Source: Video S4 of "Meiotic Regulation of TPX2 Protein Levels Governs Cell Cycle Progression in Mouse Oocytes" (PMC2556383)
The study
The authors examine the role and regulation of TPX2, a target of the small GTPase Ran, in the meiotic divisions of mouse oocytes, which build spindles without centrioles. They use siRNA knock-down, expression of tagged proteins and live imaging.

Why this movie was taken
It follows microtubules in a living oocyte after TPX2 knock-down; Video S3 is the control-siRNA counterpart. The oocyte comes from a transgenic line expressing GFP-tagged β-tubulin (grey, brighter where tubulin is concentrated). It was injected with TPX2 siRNA, held in prophase I for 5 h with milrinone, then released to mature. One panel, fluorescence only, 20X objective. Times are relative to germinal vesicle (nuclear envelope) breakdown, GVBD; the printed clock runs from 0 h to 15 h over 32 frames. The caption says one image every 20 min, but the clock implies about 30 min. One sentence in the text links this video to the 2 h siRNA condition; the caption says 5 h. No scale bar is given.

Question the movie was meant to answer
How are microtubules organised over time after GVBD in an oocyte treated with TPX2 siRNA?

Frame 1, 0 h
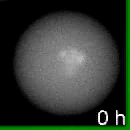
A mouse oocyte is leaving its prophase I arrest and is about to build a meiotic spindle without centrioles. Normally, nuclear envelope breakdown lets many cytoplasmic microtubule-organising centres (MTOCs) and the condensed chromosomes come together. Microtubules grow into a ball around the chromosomes, and over several hours motors and crosslinkers sort them into a bipolar spindle, which moves to the cortex so that anaphase I expels a small polar body. Chromatin helps by generating RanGTP, which frees factors such as TPX2 from importins. In other systems, TPX2 promotes microtubule nucleation, activates Aurora A and helps organise poles. The siRNA should limit TPX2 during maturation, testing which of these steps need it, although knock-down is not shown here.

At GVBD, the oocyte is still round, with no polar body in view. GFP-β-tubulin fills the cytoplasm, probably largely as unpolymerised subunits plus out-of-focus signal. It is concentrated in a few irregular patches forming a broken arc near the cell centre, with a fainter extension on one side. These are probably MTOCs and young microtubules around the former nucleus, though chromosomes are unlabelled. Tubulin has therefore begun to gather locally, but no spindle axis or poles are visible. This early stage alone cannot reveal a TPX2 defect.

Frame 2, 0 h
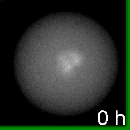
The oocyte is rapidly growing microtubules and joining its separate tubulin patches into one mass, the usual first step of acentriolar spindle assembly. The broken arc has filled in to a roughly heart-shaped cloud near the cell centre, with two brighter concentrations joined by weaker signal. The clock still reads 0 h, but probably about half an hour has passed. The cloud is about as wide as the arc was, but its share of the cell's tubulin signal has risen from about 2% to 3%, so new polymer is the clearer change. In normal mouse oocytes, dynein and kinesin-5 stretch, break up and redistribute MTOCs around this stage while new microtubules grow around the chromosomes; something similar is probably happening here, although a turn of the structure could change its outline.

The two concentrations are probably clusters of MTOCs with dense microtubules, and they should not be read as spindle poles, since no fibres run between them along a clear axis. Nucleation and early gathering therefore proceed despite the TPX2 siRNA, either because they need little TPX2 or because enough protein remains.

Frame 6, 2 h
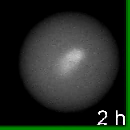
The oocyte has merged its microtubules into one denser, elongated body, so assembly is continuing despite the TPX2 siRNA. By 1 h the two tubulin concentrations had joined into an oblong mass, which then kept roughly the same axis and central position. Its share of the cell's tubulin signal rises from about 3% to 5% by 2 h, with growth slowing at the end. The dimmer cytoplasm adds little to this argument: the signal of the whole cell has fallen too, which moving tubulin into polymer would not do, so bleaching or illumination is the likelier cause.

An elongated mass is not yet proof of bipolarity. One end is broad and bright and the other fades away, with no pair of focused poles. MTOCs and microtubules are probably unevenly distributed, but a tilted structure with one end out of focus would look similar. The control oocyte of this study has a larger oval array at 2 h, with about twice the area and 7–8% of its cell's signal. The TPX2-limited oocyte may therefore make or retain fewer microtubules from early on, although this compares only two cells.

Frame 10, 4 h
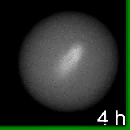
The oocyte is drawing its microtubules into a longer, slimmer body, so spindle elongation is under way despite the TPX2 siRNA. The broad, bright end narrows by 3 h and the array lengthens to about a third of the cell's diameter, then holds about that length to 4 h along nearly the same axis. It contains no more tubulin than at 2 h, so existing microtubules are probably being aligned and slid apart rather than added. In normal mouse oocytes, kinesin-5 does this by pushing antiparallel microtubules apart, which also separates MTOCs toward opposite ends; it is probably acting here too, although a turn of the structure could contribute.

The poles remain uncertain. Both ends are soft, and one still fades into the cytoplasm, which could reflect poor pole organisation, tilt or the limits of a 20X objective. The array stays near the cell centre. The control oocyte by 4 h has a spindle about half as wide again, with one pole already close to the cortex. The depleted oocyte can therefore make an elongated array, but a thin one that is not migrating; its stability is still untested.

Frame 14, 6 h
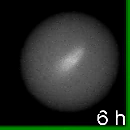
The oocyte is holding its elongated microtubule array rather than extending it further, and one end is now being drawn to a taper. That end, rounded at 4 h, narrows by 5 h and stays narrow, so microtubules there are probably converging. In other spindles, dynein with NuMA gathers minus ends this way; some such activity may persist despite the TPX2 siRNA. The opposite end still fades into a diffuse cloud. Because this asymmetry has lasted for hours, unequal pole organisation is plausible, but a steady tilt out of focus would produce the same picture.

The bright body is slightly shorter at 6 h and its axis has turned a little. Its share of the cell's tubulin signal has barely changed since 4 h, so a change in tilt or a little contraction explains the shortening better than loss of many microtubules.

The array remains central, with no polar body. In the control oocyte the spindle had one pole near the cortex by 4–5 h, so absence of actin-dependent migration is already a visible difference.

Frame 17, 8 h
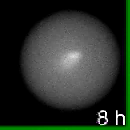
The oocyte is losing the long spindle-like form of its array and some of its microtubules: the tubulin body shortens progressively through 7 h and becomes a compact, uneven wedge by 8 h. The end that was tapering is blunt by 7 h, so the convergence of microtubules there was not maintained. The other end still spreads into a faint cloud.

A spindle turning end-on would also look shorter, but this widefield view collects light through the cell's depth, so turning alone should largely preserve the array's total signal. Its share of the cell's tubulin instead falls by about a quarter or more from 6 h, so real loss probably accompanies any turn. The brighter cytoplasm is weaker evidence, because the whole cell brightens by about 20%, far more than the array could release; imaging or more reporter must contribute. TPX2 stabilises microtubules and supports Aurora A activity in other systems, so too little TPX2 may leave this oocyte able to build an array but unable to sustain it. The array remains central, with no anaphase separation or polar body visible.

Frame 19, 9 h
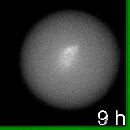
The oocyte still has a sizeable microtubule array, but it is reorienting and has not regained the microtubules lost by 8 h. It lengthens again within about half an hour of the compact 8 h wedge, then turns its axis by 9 h. So quick a recovery of length means the wedge was partly a tilted view. The total signal does not recover with the length, however: the array now holds about 3% of the cell's tubulin signal, against nearly 5% at 6 h, so turning and real loss are both happening.

Tubulin is now spread more evenly: the dense end has dimmed relative to the rest, leaving a broader body with two soft ends and no focused pole. This fits fewer or less tightly bundled microtubules, as expected if TPX2 helps stabilise and crosslink them. The turning suggests that the array is weakly anchored, probably pushed by cytoplasmic actin movements. It remains near the centre, with no anaphase separation or polar body. The control oocyte is already in anaphase at 9 h, so this oocyte is beginning to lag, although normal oocytes vary by hours.

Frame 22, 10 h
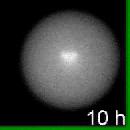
The oocyte cannot hold its dwindling microtubules in a stable bipolar form: the array keeps turning through the hour, then within the last half hour becomes a short, compact triangle. Two bright corners lie side by side, and a weaker third part fades toward the cell centre. The corners are probably dense microtubule bundles or MTOC clusters. If so, this could be a collapsing or multipolar array, as expected if too little TPX2 leaves poles weakly organised, but an elongated spindle tilting toward the viewer could look much the same.

The tubulin looks brighter than at 9 h because it is packed into a smaller patch, not because microtubules have regrown: the array's share of the cell's signal is slightly lower, about half its 2 h value. The oocyte therefore shows two faults together, a falling amount of polymer and poor organisation of what remains. Nucleation that no longer keeps pace with loss, weaker stabilisation, or both could explain the fall.

The array remains near the centre, with no anaphase separation or polar body, although many normal oocytes would be reaching anaphase I about now.

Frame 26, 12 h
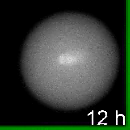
The oocyte remains in a meiosis I-like state with a mobile, shrinking array, and it is now late to divide. The array lengthens by 11 h, shortens to a compact patch over the next hour, then is elongated again at 12 h along a somewhat different axis. Recovery of length within about half an hour fits a body tumbling in and out of the focal plane better than repeated disassembly and rebuilding, so the collapsed or multipolar shape I suggested at 10 h is less likely.

Tumbling does not account for everything. Even at its longest, the array reaches only about three quarters of its 4 h length, and its share of the cell's tubulin signal falls to about 2%, from nearly 3% at 10 h. Microtubule loss is therefore continuing beneath the changes in view. The ends remain unfocused, one of them fading into the cytoplasm.

The array still lies near the centre, and no anaphase separation or polar body is visible; the control oocyte had expelled its polar body by about 10 h. Poor kinetochore attachment may be keeping the assembly checkpoint active and delaying anaphase, but a weakened spindle may also fail by itself: most mouse oocytes lacking Aurora A, a TPX2 partner, stay in metaphase I even when the checkpoint is inhibited (PMC8102010). Neither chromosomes nor checkpoint proteins are labelled here.

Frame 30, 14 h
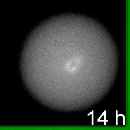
The oocyte is still in a meiosis I-like state, losing microtubules while its array turns again, probably toward end-on. The array shortens by 13 h and within about half an hour is a compact, rounded patch, with bright tubulin around a darker core. By 14 h it is a slanted oval, modestly longer again, and still has the darker core. Because the core persists while the outline changes, it is probably real. It could be a loosely packed, barrel-like array seen partly along its axis, or chromosomes excluding tubulin, but chromosomes are unlabelled.

The array holds only about 1.4% of the cell's tubulin signal, a third less than at 12 h, and no end comes to a focused pole. Because this is relative to the whole cell, bleaching alone should not produce it; continuing loss of polymer is the simplest reading, as expected if too little TPX2 leaves microtubules unstable. The array has shifted only slightly and remains far from the cortex. With no anaphase separation or polar body visible by 14 h, failure to complete meiosis I now looks more likely than a short delay.

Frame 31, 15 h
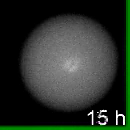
The oocyte reaches 15 h without completing meiosis I, and its microtubules are reduced to a small, diffuse patch near the cell centre. The slanted oval seen at 14 h has become shorter and fainter, with no axis or focused pole. This last fading is mostly a dimming of the whole cell: array and cytoplasm drop together, and the array's share of the signal hardly changes. Bleaching or illumination therefore explains it better than a new burst of disassembly, and the shorter outline may be another end-on view. The darker core I called probably real at 14 h is now hardly distinguishable, so it is weak evidence for chromosomes or a barrel.

Over 15 h, this oocyte gathered and elongated its microtubules, then lost about three quarters of the array's share of tubulin between 2 h and 14–15 h, without a stable bipolar spindle, migration, anaphase or polar body. The control oocyte kept its array's share steady to 7 h, had a pole near the cortex by 4 h and divided by about 10 h. That contrast fits TPX2 being needed mainly to maintain and organise the spindle. It may also help build its mass, since this array was never as large, while residual TPX2 could support the early steps.

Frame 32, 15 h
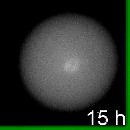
The oocyte keeps a small residual microtubule array and makes no visible progress through meiosis I in this last half hour or so. The tubulin patch stays near the cell centre at about the same size and with about the same share of the cell's signal, slightly more even in texture, with no long axis or focused pole. The long decline may therefore have levelled off, leaving a remnant in which growth and loss roughly balance, though half an hour is short against the pace of the earlier loss. An end-on view could still hide some length.

The cell is still round, with no polar body, and the array has not approached the cortex. The persistent patch suggests that the remaining microtubules are still held together, probably by chromatin and MTOCs with whatever TPX2 remains, but chromosomes and MTOCs are unlabelled. The movie therefore ends with an undivided oocyte, consistent with a failure to maintain the spindle.

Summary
A mouse oocyte builds its meiosis I spindle without centrioles: MTOCs and chromatin-driven nucleation supply microtubules, and motors and crosslinkers sort them into two poles. The spindle then normally moves to the cortex, where anaphase expels a polar body. TPX2, released by RanGTP, is thought to support nucleation, Aurora A activity, microtubule stability and pole organisation.

In this siRNA-treated oocyte, tubulin patches near the cell centre at GVBD (0 h) grew and joined into one mass by about 1 h. It became a slim array about a third of the cell's diameter long by 3–4 h. Nucleation, clustering and alignment therefore still occurred. One end tapered at 5–6 h, but this was lost by 7 h. The array then dwindled: its share of the cell's tubulin signal fell from about 5% at 2–6 h to about 3% at 9 h, 2% at 12 h and 1.4% at 14–15 h. It also turned and tilted, so its outline switched between compact and elongated while the loss continued. It stayed near the centre, and no anaphase separation or polar body was seen.

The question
Largely answered for this cell. After GVBD, microtubules gather near the cell centre (0–1 h) and form a thin elongated array (2–6 h), without a lasting pair of focused poles. From about 6 h the array loses microtubules and its stable axis, and it ends as a small, diffuse patch (15 h), without migration or division. Control Video S3 differs clearly. Its array has about twice the area by 2 h, holds a steady 7–8% of the cell's tubulin signal from 1 to 7 h, has a pole near the cortex by 4 h, enters anaphase at about 8–9 h and has a polar body by 10 h. TPX2 depletion therefore appears to spare the start of assembly, but to limit the array's mass and, above all, its maintenance. In separate work, TPX2 morpholino left 62% of oocytes with little or no spindle tubulin, and only 28% reached meiosis II (PMC9769001).

The widefield 20X view makes total signal a fair guide to polymer, but it cannot separate all tilt from shortening or resolve poles. Knock-down is not shown, chromosomes are unlabelled, and this compares one cell with one control.

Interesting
1. The array shrinks as a share of the cell's tubulin for some eight hours, even when its outline briefly lengthens or brightens. Microtubules may be losing stability, or nucleation may no longer replace what is lost. Confidence is high for the decline, low for which cause. Test by measuring turnover with photoactivated tubulin and regrowth after cold treatment, with and without siRNA-resistant TPX2.

2. The array never migrates, and its axis turns repeatedly after 8 h. A small spindle with weak poles may give the actin network too little to push on, and be turned by cytoplasmic flow. Confidence is high for the lack of migration, moderate for the turning, low for the cause. Test with 3D imaging of tubulin, pericentrin and actin, with and without an actin inhibitor.

3. The oocyte remains undivided at 15 h. In companion Video S6, another TPX2-depleted oocyte keeps its chromosomes scattered near the centre without an aligned plate, then draws them into one compact ball by 11 h, as might follow loss of the microtubules holding them apart. The checkpoint may stay active, or the remnant may be unable to separate chromosomes at all; in oocytes lacking Aurora A, inhibiting the checkpoint restored anaphase in only about a third (PMC8102010). Confidence is high that no polar body is visible, low for the mechanism. Test by following securin destruction and Mad2 with and without an Mps1 inhibitor.

